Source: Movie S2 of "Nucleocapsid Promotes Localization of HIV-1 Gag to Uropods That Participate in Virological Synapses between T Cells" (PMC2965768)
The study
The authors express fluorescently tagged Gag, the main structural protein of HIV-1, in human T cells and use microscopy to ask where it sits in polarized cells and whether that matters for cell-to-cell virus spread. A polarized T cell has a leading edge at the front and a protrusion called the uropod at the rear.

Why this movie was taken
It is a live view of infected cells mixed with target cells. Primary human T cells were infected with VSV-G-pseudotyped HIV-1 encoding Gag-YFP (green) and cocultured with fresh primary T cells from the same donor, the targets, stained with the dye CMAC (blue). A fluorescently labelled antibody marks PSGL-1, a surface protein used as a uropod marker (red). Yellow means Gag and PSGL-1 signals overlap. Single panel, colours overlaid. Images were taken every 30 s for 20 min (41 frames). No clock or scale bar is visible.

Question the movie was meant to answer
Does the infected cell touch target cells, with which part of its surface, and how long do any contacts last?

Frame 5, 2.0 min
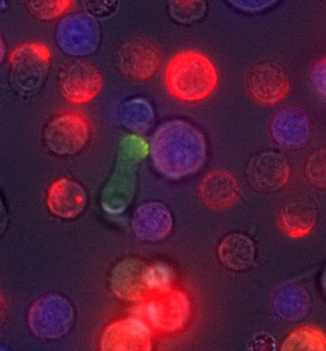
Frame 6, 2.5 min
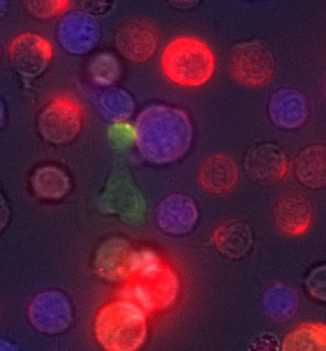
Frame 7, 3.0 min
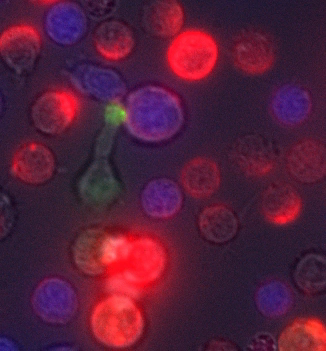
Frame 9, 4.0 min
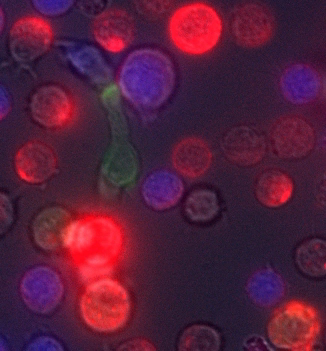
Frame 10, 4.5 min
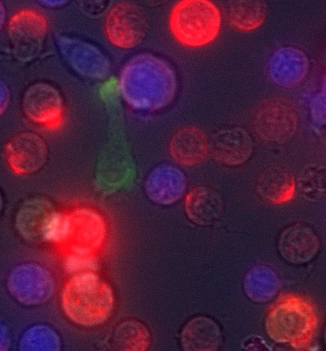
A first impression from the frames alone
Diffuse Gag shifts in bulk toward the rear when the front collapses, and may feed the uropod. Seen: when the front retracts (2.0, 8.0-8.5, 13.0-14.0 and 16.0-16.5 min) the stalk thickens and fills with smooth Gag-YFP, while the far end becomes pale. At 14.0 min the stalk is strongly Gag-filled beside two almost Gag-free lobes. When the cell stretches out (3.0, 10.0-12.0 min) the stalk is thin and pale. The knob often looks bright or shows puncta near these collapses (2.0, 7.0-8.0, 14.0, 17.5 min) and small or dim when the body is extended or spread (5.0, 17.0 min). Established: unassembled Gag is partly cytosolic, and cortical contraction can drive cytoplasm through a cell. Inference: repeated contraction may pump cytosolic Gag toward the assembly site at the contact. Cell thickness and focus could give the same pattern.

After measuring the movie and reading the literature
Gag in the stalk follows stalk thickness
In one HIV-infected T cell, the stalk glows more with the viral protein Gag when the stalk is thicker, but this does not reliably follow each collapse of the cell's front, and the Gag-rich knob touching the target cells shows no detectable gain.

An HIV-infected T cell holds two target cells with the Gag-rich knob at its rear while its front stretches and collapses. The first reader saw diffuse Gag move into the stalk at each collapse and suggested that this feeds the knob. The stalk does brighten in the frames named, but the event-by-event link and the feeding both fail.

The strongest evidence against comes from choosing collapses by rule. In 12 steps where the cell shortens by more than 8%, stalk Gag rises in 6, the tip dims in 4, and both happen in 3. The knob brightens in 3, or 5 if the next frame is allowed.

What remains is a relation between states. In 7 of the 8 named frames the stalk is brighter and wider than the movie median and the tip dimmer. Against stretched frames, stalk Gag is 29 versus 18 and width 37 versus 19 pixels. Across all 41 frames stalk and tip move oppositely (-0.55), and a longer cell has a thinner stalk (-0.50). At 14.0 min the stalk is bright beside two nearly Gag-free lobes; a delay between colours was not ruled out.

In this cell, brightness rises in direct proportion to stalk width (slope 0.99, rho 0.77). A round stalk with constant Gag concentration would do that in widefield light. This rule did not reach significance in Movie S1 (0.37), where an earlier measure even gave -0.28, though that cell hardly changes length. In the main movie one of two brightness/width measures also differs between the named states. Image totals are not conserved, and no volume marker was imaged. Passive filling is therefore the best reading, not a proven one.

The knob is unrelated to length (0.04) and to stalk filling (0.01; 0.08). A simulated 5% transfer would have been obvious. The knob's brief dimming goes with its surface marker PSGL-1 (0.67; 6 of 7 dim frames), which favours focus, tilt or folding over delivery of cytosolic Gag. I could not separate those three.

The paper uses the movie only for stable uropod contact. Its model is lateral movement on the membrane, and its myosin light chain kinase inhibitor removes polarity altogether, so it does not test pumping. Fluid redistribution during shape change is established, and cytosolic Gag joining patches has been reviewed. What is left is an ordinary shape effect in one cell. Confocal stacks with an inert volume marker would settle it.

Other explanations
1. Contraction pumps cytosolic Gag to the assembly site (about 3%). For: cytosolic Gag is reported to join patches. Against: knob rises in 3 of 12 shortening steps (5 of 12 by the next frame); no correlation with length or stalk, also after regressing out PSGL-1 (0.05). Gains well below 5% per event, or slow ones, are not excluded. The raw knob-stalk correlation of 0.36-0.42 was positive but vanished clear of knob glow.
2. Focus or tilt alone (about 17% for the stalk, about 75% for knob flicker). For: knob and non-knob brighten together (+0.46). Against for the stalk: tip and stalk move oppositely. Against for the knob: brightfield sharpness did not explain it (-0.11), and wider apertures barely reduced its variation (CV 0.17 to 0.15), so real change of knob shape remains possible.
3. Dark lobes arise because colours were taken at different moments (about 30%, lobes only). Capture order is not in the Methods and the offset was not measured.
4. Real concentration in the stalk (about 5%): one of two brightness/width measures.

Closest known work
Nearest: PMC13008352 (opened passages): cell-shape change requires fluid redistribution, with flows lasting seconds. Same general principle; no HIV or T-cell uropod in the passages read. Left as new: only an illustration that diffuse Gag in one uropod stalk tracks stalk width.
PMC2965768 (opened passages, figures): same cell; stable uropod Gag and lateral patches; no shape analysis of diffuse Gag.
PMC3185721 (opened passages): review; membrane-bound and cytosolic Gag join patches, patches move laterally to the synapse; no contraction-driven feeding.
PMC3399408 (opened passages): review of Gag, microdomains and uropods; no bulk flow.
PMC6334456 (opened passages): Env then Gag recruitment to contacts; no link to contraction.
PMC4598863 and PMC7480866 (abstracts only): rear contraction or squeezing; no Gag.

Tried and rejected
Rule-picked shortening steps instead of hand-picked frames: link at chance. First stalk window (17-37 px): knob correlation was knob glow. Mask width may follow brightness: redone at half intensity, held in S2, not significant in S1. Lagged knob-length tests: inconsistent. Neighbour sharpness as focus index: uninformative. Not runnable: volume marker, z-stacks, live myosin inhibition. Not run: channel-timing offset. Searches for contraction-driven Gag delivery found none.

